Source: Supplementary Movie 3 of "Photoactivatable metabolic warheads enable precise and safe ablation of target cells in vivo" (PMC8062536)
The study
The authors make small light-activated compounds (photosensitizers) attached to metabolites such as amino acids or glucose, and test them on bacteria, human glioblastoma cells and zebrafish larvae grafted with glioblastoma cells. In the fish, a glucose-linked compound (compound 15) is injected into the yolk sac and the larva is illuminated with visible light.

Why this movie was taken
It is the untreated control for a check of vital signs; a companion movie shows a larva given compound 15 plus light. One representative untreated larva, 3 days post-fertilization, was anaesthetized with MS222, mounted sideways in 3% methylcellulose and recorded continuously with a Hamamatsu camera at 40 frames per second. Single greyscale panel, 500 by 500 pixels, 400 frames (about 10 s at that rate). No fluorescent marker or colour is described for this recording; the illumination mode is not stated. No clock, scale bar or labels are visible in the first and last frames. Whether this larva carried grafted cells is not stated.

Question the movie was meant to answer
What does the heartbeat of an untreated larva look like, for comparison with a treated one?

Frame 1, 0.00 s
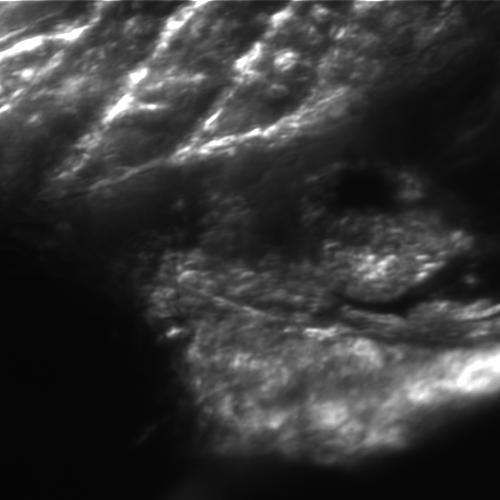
The subject is the heart of a live zebrafish larva at 3 days post-fertilization, known from other work to have two working chambers. Pacemaker cells near the venous inlet start each beat, and excitation sweeps through the atrium, pauses at the atrioventricular canal, then crosses the ventricle. Blood is thereby pushed toward the gill arches and body, with developing valve tissue limiting backflow. Unanaesthetized larvae at this age usually beat about two to three times per second, so 40 frames per second should sample each cycle well. MS222 blocks voltage-gated sodium channels, which stills skeletal muscle but can also slow the heart. This untreated larva supplies the baseline rhythm for judging whether compound 15 plus light harms cardiac function.

Here the tissue looks intact. A rounded, granular mass borders a dark cleft, probably a heart chamber, its grain perhaps coming from nucleated red cells, beside pericardial space. The oblique bright bands above are probably connective-tissue boundaries between muscle blocks, and the bulky tissue below may be yolk or ventral body wall. Contrast is unlabelled, so these identities are tentative. A single frame cannot reveal contraction phase or rate; rhythmic motion must confirm which structure is the heart.

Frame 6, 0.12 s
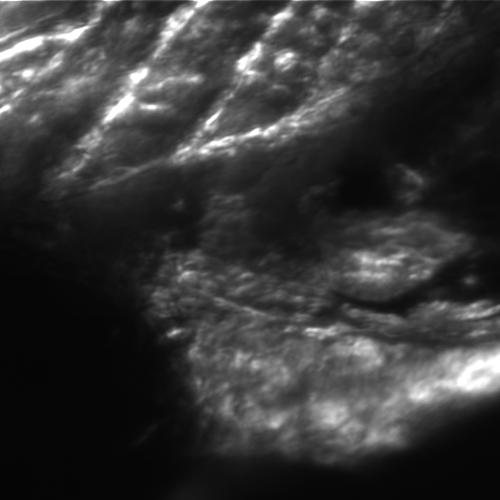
The suspected heart chamber launches a surge of blood, which supports its tentative identification. Its contents change from distinct grains to lengthwise streaks, mostly between 0.02 and 0.07 s, and the streaks then persist with smaller changes. The best explanation is that nearly stationary blood cells began to flow and smeared along their path during each exposure. Alternatively, the cardiac wall moved through the focal plane, replacing blood texture with muscle or lining texture.

The surge reaches the body at once: from about 0.03 s, bright cells start to jump along a fine vessel at a boundary between two muscle blocks. This phase therefore probably includes ventricular ejection into the arteries. If the mass is the atrium or a vein instead, it could be refilling at the same moment. Its lower border against the dark cleft barely shifts, so no clear inward squeeze shows which.

The muscle blocks themselves stay still, consistent with MS222 immobilization, so the change comes from the circulation rather than whole-body movement. Less than a full cycle is probably covered, so no rate can be given.

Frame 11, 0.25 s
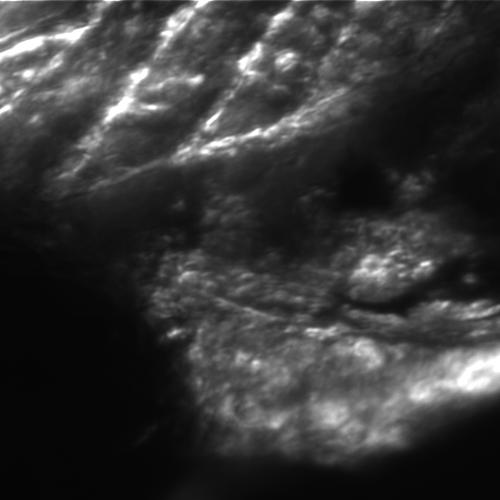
Motion inside the suspected heart chamber is slowing, probably as one surge of blood ends. The lengthwise streaks break up from about 0.17 s, and by 0.22 to 0.25 s they have given way to separate bright grains and a small ring-like profile. Nucleated red cells that move less during each exposure would look this way. A small patch above the chamber turns from smooth to granular at about the same time, perhaps because it holds blood driven by the same pump. Heart wall moving back through the focal plane could still produce part of this change.

The chamber's tapered end beside the dark cleft fades while its lower border shifts only slightly, so local emptying cannot be separated from loss of focus. The grain-to-streak-to-grain sequence supports pulsatile motion, but filling and ejection could each produce one such surge. It therefore need not mark a complete beat, and repeated phases are needed to measure the rate. The muscle blocks remain still.

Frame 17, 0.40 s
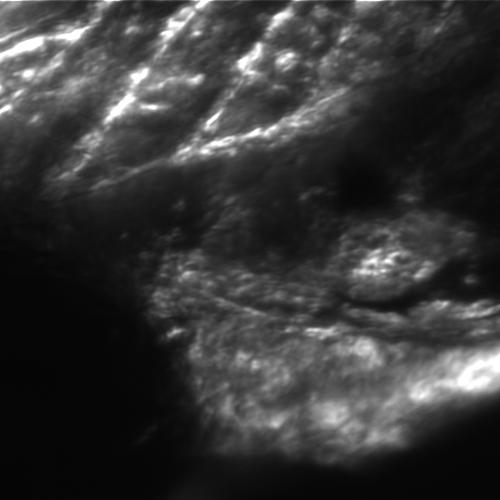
The blood in the suspected chamber probably makes a second, weaker movement and then slows again. Separate grains at 0.25 to 0.27 s soften and merge at 0.30 to 0.32 s, then sharpen by 0.37 to 0.40 s in a new arrangement, without the earlier ring-like profile. Rearranged grains fit circulating cells displaced within a lumen better than fixed wall texture swinging back into place, although out-of-plane wall motion could contribute.

The small patch above loses most of its grain over the same interval, as if blood left it or it moved out of focus. Meanwhile, the upper part of the chamber away from the trunk muscle becomes a smoother, more clearly bounded lobe, possibly heart wall entering the focal plane. The border beside the dark cleft hardly moves.

About 0.25 s separates the two movements, and counting each as a beat would give nearly four per second, fast for an anaesthetized larva. Cells in the trunk vessel, which jumped with the first surge, stay almost motionless through this one. The weaker movement therefore sends no visible pulse to the body and is probably a later phase of the same cycle, such as relaxation or early filling, rather than a second beat.

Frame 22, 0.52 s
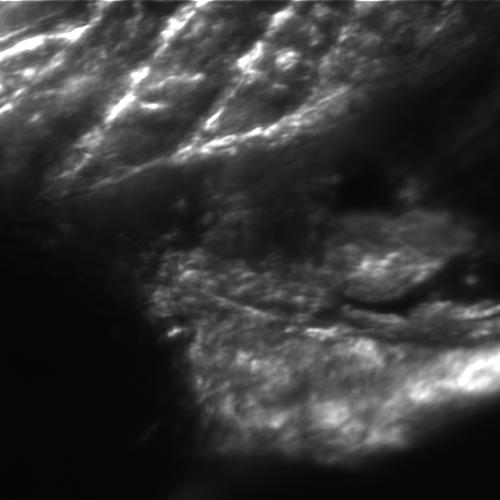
The heart rests briefly and then begins a new movement, probably filling ahead of the next ejection. Blood grains in the suspected chamber stay sharp and nearly in place from 0.40 to 0.45 s, soften at 0.47 s, and are drawn into oblique streaks by 0.50 to 0.52 s. Grain also disappears along the whole upper part of the chamber, leaving it smooth. Fast blood smeared within each exposure could cause this, as could heart wall swinging into focus.

This streaking resembles the first surge but is probably a different phase. The first surge began from a chamber that was granular throughout and set cells jumping in the trunk vessel, whereas those cells are still at rest at 0.52 s. Movement inside the chamber without an arterial pulse fits atrial contraction filling the ventricle, although no chamber wall identifies which compartment is moving.

The fully granular starting state has not returned by 0.52 s. If that state recurs once per cycle, the cycle is longer than this, so the rate is below about 115 beats per minute; no complete interval has yet been seen. The pause before the abrupt motion resembles diastolic rest.

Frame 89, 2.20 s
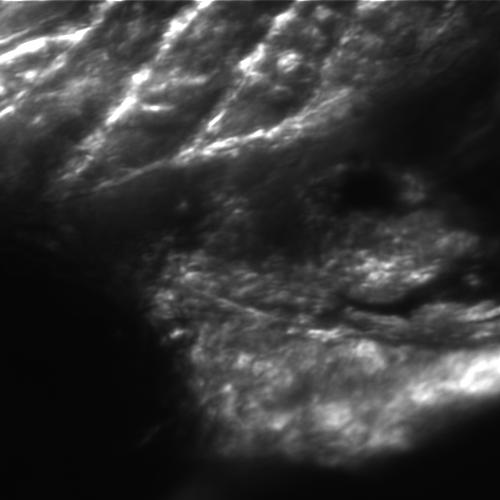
The heart completes three cycles without visible decline, as expected of a healthy baseline. The whole chamber becomes granular near 0.57, 1.12, 1.67 and 2.20 s, about 0.55 s apart or near 110 beats per minute. From 1.67 s it smears into streaks by 1.75 to 1.80 s, regains sharp grains in its lower part by 1.87 to 1.95 s, then returns to the granular state by 2.20 s.

Cells in the vessel between the muscle blocks jump forward from about 0.64, 1.16 and 1.69 s, each time just after the granular state, and stand almost still before the next jump. Each heartbeat therefore drives blood into the trunk.

At 1.95 s the upper lobe beside the tapered end is smooth and sharply bounded while nearby grains are crisp. Blood smeared by fast flow, suggested earlier for this lobe, therefore cannot be the whole explanation; heart wall probably swings into focus there, or blood cells leave that part of the lumen.

The cleft keeps its width, giving no sign of swelling or fluid build-up. The muscle blocks drift by only about 2% of the chamber's length, without a twitch, consistent with continuing anaesthesia.

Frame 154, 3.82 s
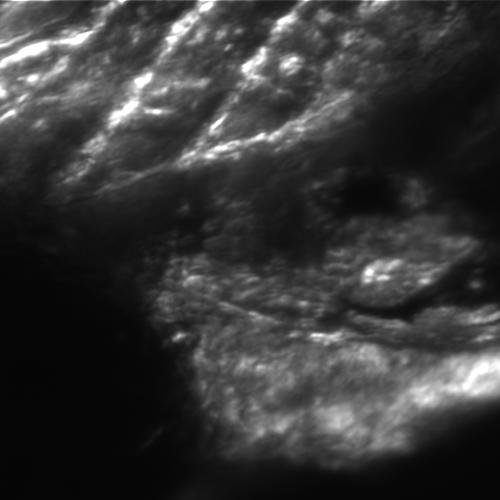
The heart beats three more times at the same pace, with short bursts of blood movement separated by slow phases. The suspected chamber is granular throughout at 3.30 s and smears into streaks by 3.37 to 3.42 s. Separate grains return by 3.50 s and only rearrange gradually until 3.75 s, while the upper lobe beside the tapered end stays smooth. At 3.82 s grain is spreading back through the chamber and around the dark oval above it, as the granular state returns.

That state recurs near 2.20, 2.75, 3.30 and 3.82 s, a cycle of about 0.55 s or 109 beats per minute. Cells in the trunk vessel jump from about 2.24, 2.79 and 3.34 s. One bright cell beside a muscle boundary stops at about 2.40 s and stays until 2.80 s, when the next pulse clears it, so these small vessels fall almost still between beats.

A ring-like profile reappears at 3.50 to 3.55 s, as after the first surge. Its recurrence at a similar phase suggests wall or valve tissue crossing the focal plane rather than a passing blood cell. The cleft keeps its width, so there is still no sign of pericardial swelling, although the whole larva begins to drift in its mount.

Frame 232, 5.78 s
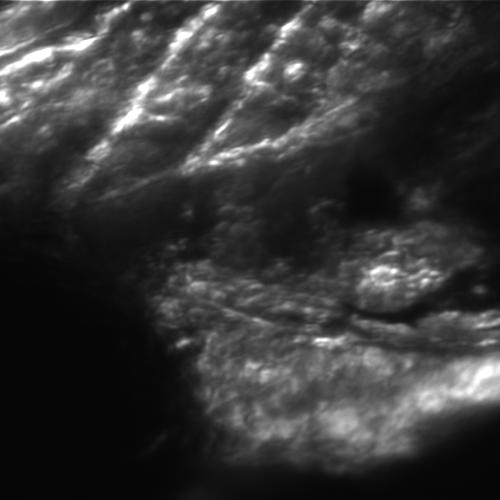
The heart keeps a steady, unweakened beat, and its phases follow a repeatable order. In the suspected chamber, crisp grains rearrange slowly from 5.25 to 5.38 s and blur at 5.45 s. The whole chamber is granular at 5.50 s, then streaks by 5.58 to 5.65 s before grains return by 5.78 s. The granular state also appears near 4.40 and 4.95 s, so the period remains about 0.55 s, near 109 beats per minute.

The trunk circulation now helps to order these phases. Cells in the vessel between muscle blocks are at rest during the blur and jump from about 5.54 s, as the chamber starts to streak. The blur is therefore probably filling driven by the atrium, and the streaking coincides with ventricular ejection, although the mass could still be a compartment that refills while the ventricle empties. Its lower border and the cleft floor shift together by only 1 to 2% of its length per beat, so neither shows a squeeze.

The muscle blocks, chamber and ventral tissue also drift and rock together, most strongly between 5.0 and 5.5 s, so the larva moves as a body in its mount rather than twitching. The cleft shows no widening.

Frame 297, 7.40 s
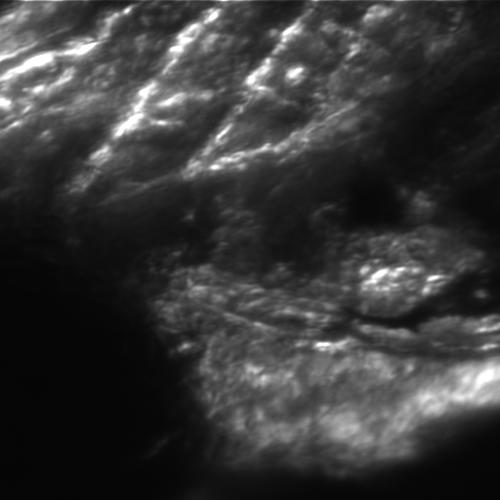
The heart holds a regular rhythm with no sign of weakening. The suspected chamber is granular throughout at 7.15 s, 1.65 s after the 5.50 s match, and three pulses of blood in the trunk vessel, from about 6.06, 6.64 and 7.16 s, mark the same three beats. The rate remains near 109 beats per minute.

Within the last cycle, grains rearrange slowly from 6.88 to 7.00 s, blur at 7.08 s, sharpen briefly at 7.15 s, blur again through 7.27 s and return by 7.33 to 7.40 s. Blood or wall therefore seems to halt momentarily between two fast movements. The trunk pulse starts only after that halt, which fits atrium-driven filling giving way to ejection. The bright grains also gather into a compact patch at 7.08 to 7.15 s and spread afterward, so wall deformation probably contributes alongside blood flow.

The patch and rim around the dark oval above become granular at 7.15 s too, supporting a shared pump. The cleft has not widened. The whole larva rocks in its mount, clearly so between 6.5 and 7.2 s, but its muscle blocks shift smoothly with the ventral tissue and show no twitch.

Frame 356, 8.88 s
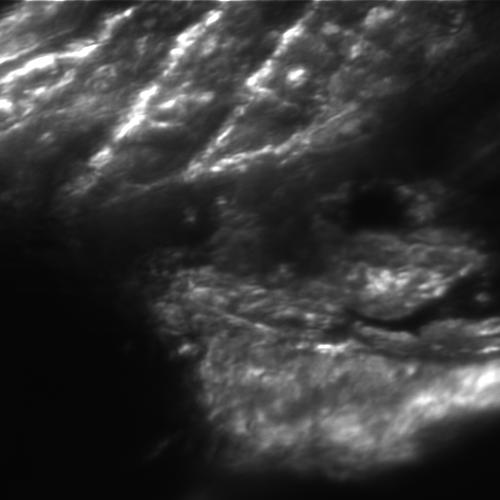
The heart is still beating at the same pace near the end of the recording, with no visible decline. The suspected chamber is blurred at 8.35 to 8.42 s, and separate grains emerge by 8.47 s. These rearrange slowly until 8.67 s, while the upper lobe beside the tapered end stays comparatively smooth. They then soften at 8.75 to 8.80 s, grain fills the whole chamber at 8.83 s, and streaks begin by 8.88 s.

Thirteen cycles separate the granular states at 1.67 and 8.83 s, each about 0.55 s, or 109 per minute. Successive beats differ by no more than about one or two frames, so any real irregularity is smaller than this recording can resolve. Cells in the trunk vessel jump again from about 8.86 s.

A bright core persists through the cycle while grain in the surrounding lobe comes and goes. The chamber therefore does not visibly empty in this plane; blood probably remains there, or the core is partly wall tissue. The patch above becomes granular again at 8.83 s, in step with the chamber.

The cleft has not widened, and the body only rocks gently, giving no sign of pericardial swelling or lightening anaesthesia. Rhythm is thus a firmer baseline here than pumped volume.

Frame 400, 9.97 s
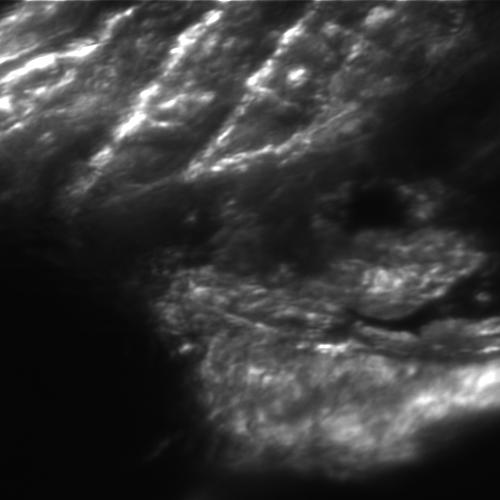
The cardiac cycle keeps its pace to the end of the recording. The pulsing mass is granular throughout again by 9.92 to 9.97 s, two beats of about 0.55 s after the 8.83 s match, and blood in the trunk vessel jumps with these beats from about 9.41 and 9.96 s. The rate stays near 109 per minute, with no weakening of the motion. In the last cycle its blood probably surges by 9.53 s, when the grain smears. Separate grains return by 9.65 s and rearrange more slowly through 9.78 s, while the lobe near the tapered end turns smooth. A second movement softens them at 9.85 to 9.90 s, before grain refills that lobe.

The mass still cannot be named with certainty. A contracting ventricle should pull its border inward, yet this border shifts only slightly, in step with the cleft floor. An atrium, a large vein near the heart, or a ventricle cut at an unfavourable plane could all carry this pulse. The heart's rhythm is therefore a usable baseline for the treated larva, whereas contraction strength and output are not. The cleft has not widened, and the muscle blocks only rock slightly.

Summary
A larval heart drives blood by alternating filling and ejection. Here a blood-filled mass beside a dark cleft shows that rhythm, although whether it is the ventricle, the atrium or an adjoining vein is unresolved. Each cycle runs in the same order. Grains blur briefly, the whole mass becomes granular for a moment, blood smears into streaks, separate grains return with a weaker second movement, and a slow phase follows. The granular state recurs about every 0.55 s from 0.00 to 9.97 s, with 18 recurrences after the start. The motion within each beat does not weaken, and the cleft does not widen.

Red cells in a fine vessel between the muscle blocks confirm that the heart is pumping. They jump forward once per cycle, starting as the chamber begins to streak, and stand almost still before the next jump. The blur that precedes each jump is therefore probably atrium-driven filling, and the streaking coincides with ventricular ejection.

The larva also drifts as a body by roughly one eighth of the mass's length, mainly from about 3 to 7.5 s, and rocks as it does so. No abrupt twitch appears, consistent with anaesthesia.

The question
The movie answers well for rate and rhythm. This untreated, anaesthetized larva beats regularly at 109 per minute: the chamber texture and the trunk-vessel pulses independently give 0.55 s per cycle. Beat timing scatters by about 0.02 s, less than one frame, so any finer variability is hidden. The frames at 0.00, 2.20 and 9.97 s show the recurring granular phase; those at 0.40 and 7.40 s show the phase with a smoother upper lobe.

The companion treated larva beats at about 139 per minute, also regularly. Its heart is therefore not slower than this one, but two single animals cannot show an effect of treatment. Untreated, unanaesthetized larvae of this age averaged about 147 per minute at 22 °C, and rate rises steeply with temperature (PMC2291041). In that work MS222 weakened wall motion before it slowed the heart. The temperature and dose here are not stated, so neither can be blamed for the lower rate.

Contraction strength, output and valve function cannot be read, because no chamber wall visibly squeezes inward.

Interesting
First, blood in the small trunk vessels almost stops between beats. One bright cell rests beside a muscle boundary from about 2.40 to 2.80 s and is cleared by the next pulse. Confidence is high that the movement follows the heartbeat and moderate that the moving objects are red cells. Labelled red cells and endothelium would test it, and the same readout could compare perfusion in treated larvae.

Second, the body rocks about 2.1 times per second, slightly faster than the heart's 1.8, and mostly out of step with it. Heartbeat recoil alone is thus an unlikely cause; vibration or a loosened mount is possible. By contrast, the tissue flooring the cleft shifts slightly with each heartbeat, as if the beating heart moves it. Confidence in both motions is high, in the cause of the rocking low. A dead larva in the same mount would test it.

Third, the dark oval above the mass stays dark and in place while grain appears around its rim and in the patch beside it once per cycle. It may be a pigment cell hiding part of a larger blood space rather than a separate lumen. Confidence in the recurrence is high, in the identity low.

Fourth, the texture of the bright core shifts toward the tapered end just after the granular state and back about 0.1 s later. Blood swinging to and fro or wall motion could cause this; confidence is moderate in the shift and low in its cause. Fast volumetric imaging of labelled heart muscle and blood would decide both this and which chamber is in view.

